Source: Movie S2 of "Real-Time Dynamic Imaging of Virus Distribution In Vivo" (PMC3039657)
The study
The authors couple a near-infrared dye, IR800 (excitation/emission 745/795 nm), to particles of a replication-defective adenovirus serotype 5 vector (Ad-GL), inject them into the bloodstream of living, anaesthetised hairless mice (SKH1-type, female, 6–8 weeks) and image the whole animal.

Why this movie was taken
One mouse received 2×10^11 virus particles in 200 µl through a jugular vein catheter, while already in the imaging box. The virus was labelled under the low-dye condition (10,000 dye molecules per particle in the reaction); separate movies show free dye and high-dye virus. Single greyscale view; brighter means more near-infrared light, from dye or from background such as chlorophyll in chow in the digestive tract. The paper notes a dark spot in the neck from the catheter. Exposures were 250 ms, acquired every 500 ms for 30 min; this file has only 31 frames, so its frame interval is uncertain. No printed clock or scale bar.

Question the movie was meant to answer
Where in the body does near-infrared signal appear after injection, and how does it change over time?

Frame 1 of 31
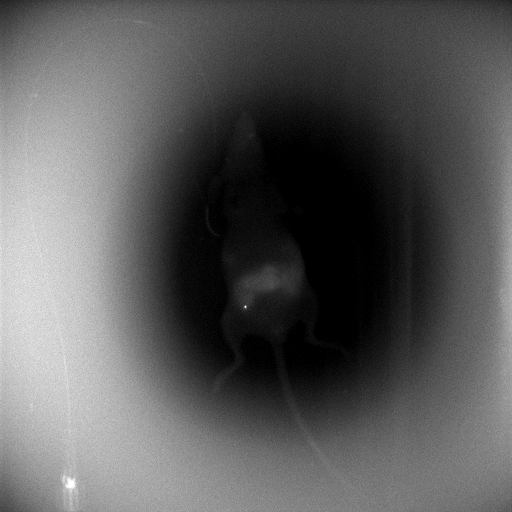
The subject is a living mouse whose circulation is about to carry dye-labelled adenovirus. Virus entering the jugular vein should pass through the right heart and lungs, then reach every organ through the arteries. From other work, the liver removes most intravenous adenovirus 5 from mouse blood within minutes: Kupffer cells and sinusoidal endothelium scavenge particles, and coagulation factor X bound to the capsid's hexon helps particles attach to hepatocytes. IR800 marks the capsid, so its signal reports where particles or detached dye travel, not whether cells become infected or express genes. The movie therefore tests how quickly signal leaves the blood and which organs collect it.

The animal appears to be in its pre-injection state, or at least no labelled blood is evident: the chest, neck and limbs are nearly dark, and the upper abdomen, where the liver lies, is not bright. The broad, irregular glow across the mid-abdomen is probably chlorophyll from chow in the stomach and bowel, a baseline that later liver signal must be separated from. A sharp point in the lower abdomen has no clear source; it could be food residue or surface contamination. The strong spot outside the mouse, on what looks like the catheter line, may be virus waiting to be injected.

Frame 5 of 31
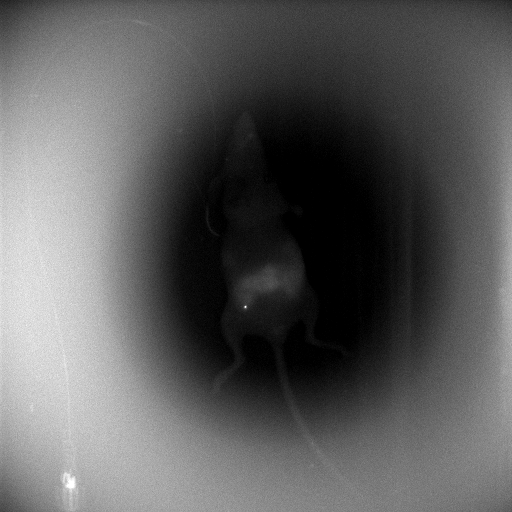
The mouse's blood now carries label, and the chest receives it first. At frame 4 IR800 signal appears in a patch over the heart and lungs, with a fainter strip running up the neck toward the catheter, while the head, limbs and belly are still at baseline. This is the route a jugular injection should take: down the vein into the right heart, through the lungs, and only then into the arteries. By frame 5 the chest is about 70% brighter than at the start, well beyond flicker, and so local that a change in excitation cannot explain it.

Arterial delivery begins at frame 5: one forepaw brightens clearly, and the tail base, hindquarters and left flank of the abdomen begin to rise. In mice blood crosses the lungs in under a second (PMC7921594), so this one-frame lag suggests that these early frames are probably close together, perhaps seconds or less.

The liver has gained nothing: the belt under the diaphragm is unchanged between the brightening chest and the gut glow. The lower abdominal point is also steady, so it is not an organ collecting virus.

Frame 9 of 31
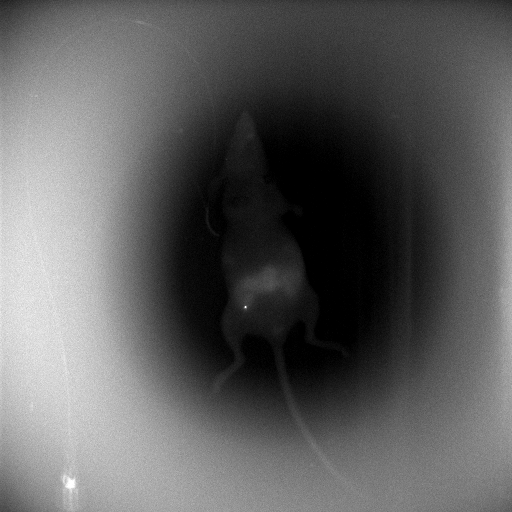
The mouse's circulation fills with label, region by region. From frame 6 the neck, head, hind limbs and tail climb steadily, while the chest, which led, reaches its highest level at about frame 8, twice its starting brightness, and then stops rising. This order, heart and lungs before head and limbs, is what arterial spread of capsid-bound IR800 should give; dye detached from capsids would travel the same way. A levelling chest suggests that most of the dose has entered and mixed with the blood. The gut glow gains only a few percent, as expected if blood adds a little light over bright chow.

The liver lags behind the rest of the trunk. A patch on the left flank of the upper abdomen, probably spleen or stomach wall, brightens by frame 6, but the belt under the diaphragm stays dark until frame 7. The liver takes most of its blood from the portal vein, after gut and spleen, which could account for the delay, and its blood-rich tissue absorbs light. At frames 8 and 9 the belt begins to rise, just as the chest levels off, so the liver may be starting to hold label and not merely pass it along.

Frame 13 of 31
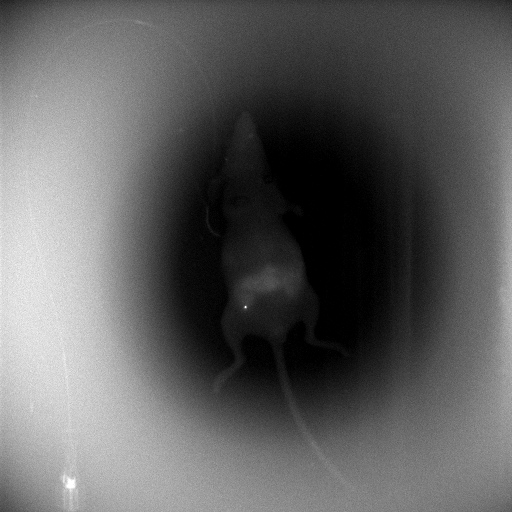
The mouse's liver is now gaining label faster than any other part. The belt of tissue between the chest and the gut glow brightens by about a third over these four frames, while the chest stays level and the limbs and tail have almost stopped rising. A liver that merely held labelled blood should level off with the chest, so the split points to capture. In other work sinusoidal endothelium took up about 90% of adenovirus in the mouse liver within a minute and Kupffer cells about 10% (PMC3182912); these are probably the cells at work here, though the movie cannot resolve them and detached dye could also enter the liver.

The liver's rise is steepest at frames 10 and 11 and then slows. With no known frame interval, this cannot be turned into a clearance rate.

The circulation still holds label: head, tail and feet keep the brightness they reached, and the chest has lost almost none. The gut glow keeps its shape, which still fits chow. The catheter outside the animal looks the same as before, so it does not show whether virus is still entering.

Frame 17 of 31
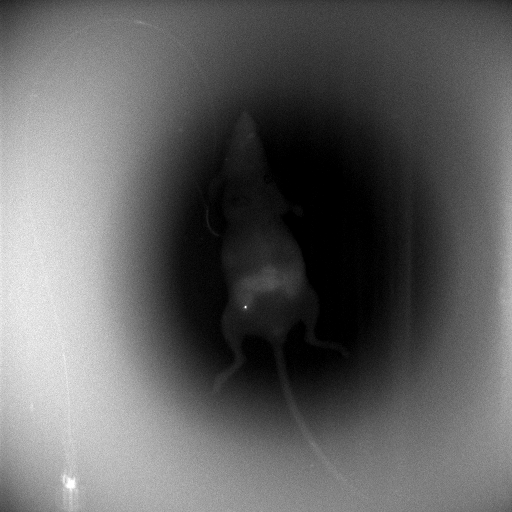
The mouse's liver continues to collect label, more slowly than before. The tissue under the diaphragm gains about another tenth between frames 13 and 17, and the rise stays confined to that region, while chest, head, limbs and tail hold level. The liver is now nearly twice its starting brightness and clearly lighter than the chest. Continued growth in one organ, with the blood-filled tissues steady, fits retention of capsids by sinusoidal endothelium and Kupffer cells better than a large liver blood volume, which should not keep rising.

The slowing could mean that fewer particles remain free to be caught, or that the liver's scavenger cells are approaching their capacity. In other work Kupffer cells and sinusoidal endothelium share this load, and the movie cannot say which is limiting. The blood-filled tissues have not faded to match, so some label probably stays in circulation or in skin vessels.

Free IR800-type dye is cleared through the kidneys (PMC6394806, in pigs). The bladder region does not stand out from the lower abdomen, which is weak evidence against heavy dye excretion. The gut glow stays in place, as chow should.

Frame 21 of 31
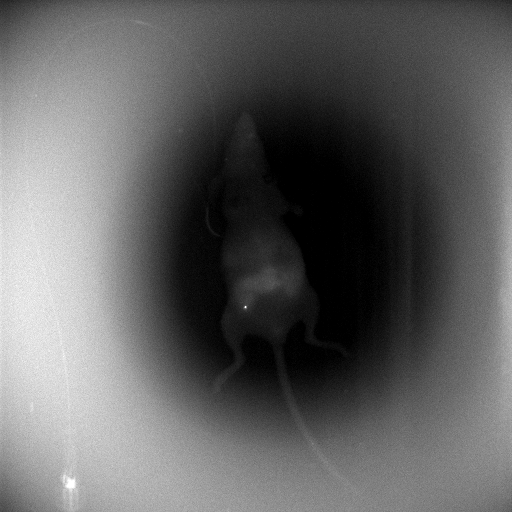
The mouse's liver adds a further small amount of label, about 8% since frame 17, while the chest and neck stay level or lose a few percent. The tissue under the diaphragm is now twice as bright as the chest, and the step between them follows the dome of the diaphragm. Capsids held by sinusoidal endothelium and Kupffer cells would shift the balance this way, because captured label stays put. Glow scattered from chow in the gut cannot explain the gain, because the gut itself has not brightened over these frames.

The liver's uptake is still slowing, as expected if the pool of free particles is shrinking. The blood pool, however, shows little loss: head, paws and tail keep their signal. Part of what they hold may be label that liver cells do not take up, such as dye on plasma proteins, or label lodged in skin vessels. The bladder region stays dim, again giving no sign of heavy dye excretion.

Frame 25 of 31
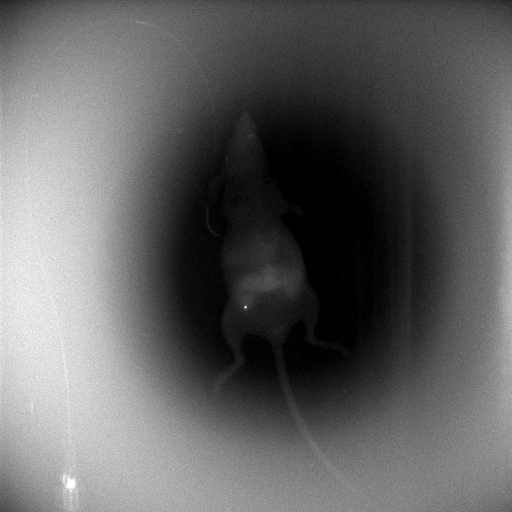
The mouse's liver is still gaining label, but only slightly: about 5% since frame 21. The chest and neck drift down a percent or so, within the scatter between frames, so the gap between liver and blood-filled tissue widens a little more. The shrinking steps fit an uptake process approaching its end point, with sinusoidal endothelium and Kupffer cells retaining what they have taken. Steady liver blood would give no growth, and the gut glow, the other possible source of light, is unchanged.

The liver's signal is uneven, with a lighter central area and a dimmer patch toward the left flank, where the stomach or a deeper lobe may lie. The dim patch is close to the area that brightened early with arrival of labelled blood, so it probably belongs to tissue that fills with blood but does not retain label as the liver does.

The head, limbs and tail hold their signal, so blood clearance remains slight over the frames shown, and the bladder region stays dim. The catheter outside the animal is unchanged and does not show whether virus is still being delivered.

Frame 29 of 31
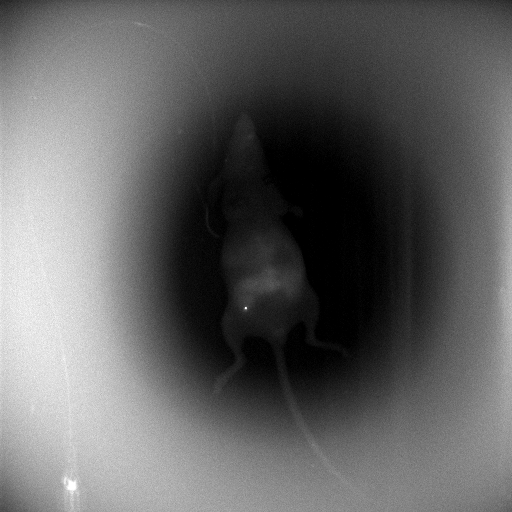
The mouse's liver is close to a plateau. The tissue under the diaphragm gains about 3% more between frames 25 and 29, while the chest and neck fall by a few percent, so the liver is now about 2.3 times as bright as the chest. Sinusoidal endothelium and Kupffer cells that retain capsids while the blood pool declines would produce this divergence, which brighter excitation alone would not. The blood's loss is modest: the chest has given up only about a quarter of the signal it gained at its peak, and the head much less.

At frame 29 the whole mouse shifts slightly toward its tail, from snout to hind foot, and the catheter tubing moves with it. This is a small displacement of animal and tubing together, not bowel movement, so it says nothing about peristalsis and does not affect the liver reading.

The catheter loop beside the shoulder is as bright as before. The limbs and tail keep their signal and the bladder region stays dim, so neither full blood clearance nor heavy dye excretion is evident.

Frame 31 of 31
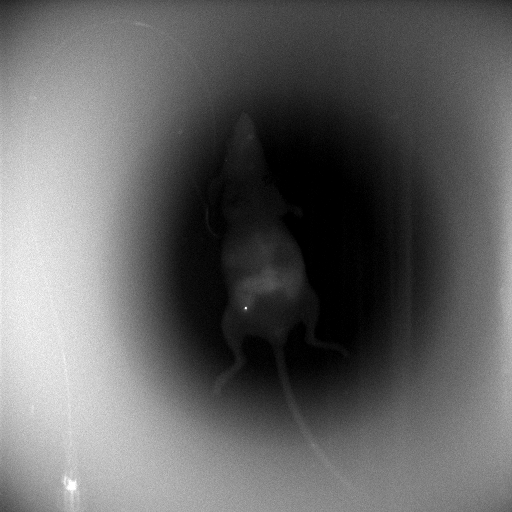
The mouse's liver ends the movie as the main place where new label has built up. The tissue under the diaphragm has not changed measurably since frame 29, so uptake has nearly levelled off at a little over twice the starting brightness. The added signal there is more than double that left in the chest or head. Such a stable excess fits capsids retained by sinusoidal endothelium and Kupffer cells; liver blood volume and scattered gut light do not explain it, since the blood-filled tissues and gut showed no matching rise.

The small shift of the mouse at frame 29 persists, so it was a change of position and not a breath.

The head, limbs and tail keep their signal and the bladder region stays dim, so the blood is not fully cleared and heavy excretion of free dye is not evident. With low-dye virus, this view supports spread through the circulation followed by liver accumulation. Whether the light in the liver is still attached to capsids is not shown.

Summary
The mouse's circulation carries IR800-labelled adenovirus from the jugular vein through the heart and lungs to the body, and its liver then accumulates label. At frames 1–3 the head, chest and limbs are nearly dark and only the mid-abdomen glows, probably from chow. At frame 4 the chest lights first, with a faint strip toward the neck catheter; at frame 5 a forepaw and the hindquarters begin to follow. By frame 8 the chest has peaked at twice its baseline, and the head, limbs and tail level off by about frames 9–11.

The liver behaves differently. The tissue under the diaphragm stays dark until frame 7, begins to rise at frames 8–9, climbs fastest at frames 10–11, and approaches a plateau by about frame 29, at a little over twice its starting brightness. About half the gain is reached by frame 11. Meanwhile the chest loses about a quarter of its added signal, and the head and limbs lose little or none. From other work, sinusoidal endothelium and Kupffer cells are the likely captors (PMC3182912). The bladder region stays dim.

The chest leads the forepaw by one frame, and blood crosses mouse lungs in under a second (PMC7921594), so the early frames are probably far closer together than the one-minute steps that 31 frames over 30 minutes would give. Spacing may be uneven.

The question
The movie answers where and in what order: chest first (frame 4), then head, limbs, tail and hindquarters (frames 5–9), then liver (frames 8–29). Growth in the liver while the chest declines rules out a simple change in excitation, which drifts up by only about 7%. The gut glow is present from the start and is mostly background. The authors' free-dye and high-dye virus movies show the same chest-first order and a late liver rise. With high-dye virus the chest fades much further as the liver fills; with free dye the chest hardly fades. Because free dye also reaches the liver, liver signal alone does not prove that capsids are there. The movie cannot give clearance rates or identify the capturing cells.

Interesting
1. The liver signal is uneven at frames 25 and 31, with a lighter central area and a dimmer patch toward the left flank. That side brightened early, at frames 5–6, before the liver, so it may be spleen or stomach that fills with blood but retains little label; a deeper liver lobe is also possible. Confidence is low to moderate. Imaging the exposed organs, then sectioning the liver with capsid, endothelial and Kupffer-cell staining, would test this.

2. The head, tail and limbs keep their signal while the liver fills and the chest fades only partly. In other work most adenovirus leaves mouse blood within minutes (PMC3182912), so the remaining light may be detached dye on plasma proteins, virus on blood cells, or label in skin vessels; the recorded time may also be short. Confidence is moderate. Serial blood samples measured for both dye and viral genomes would separate these.

3. The bladder region never stands out from the lower abdomen, which suggests little free dye reaches urine, although low dye loading or a short recording could hide it. Confidence is low. Collected urine could be measured for IR800, and Kupffer-cell depletion beforehand would show whether blocking liver capture prolongs blood signal or increases excretion.

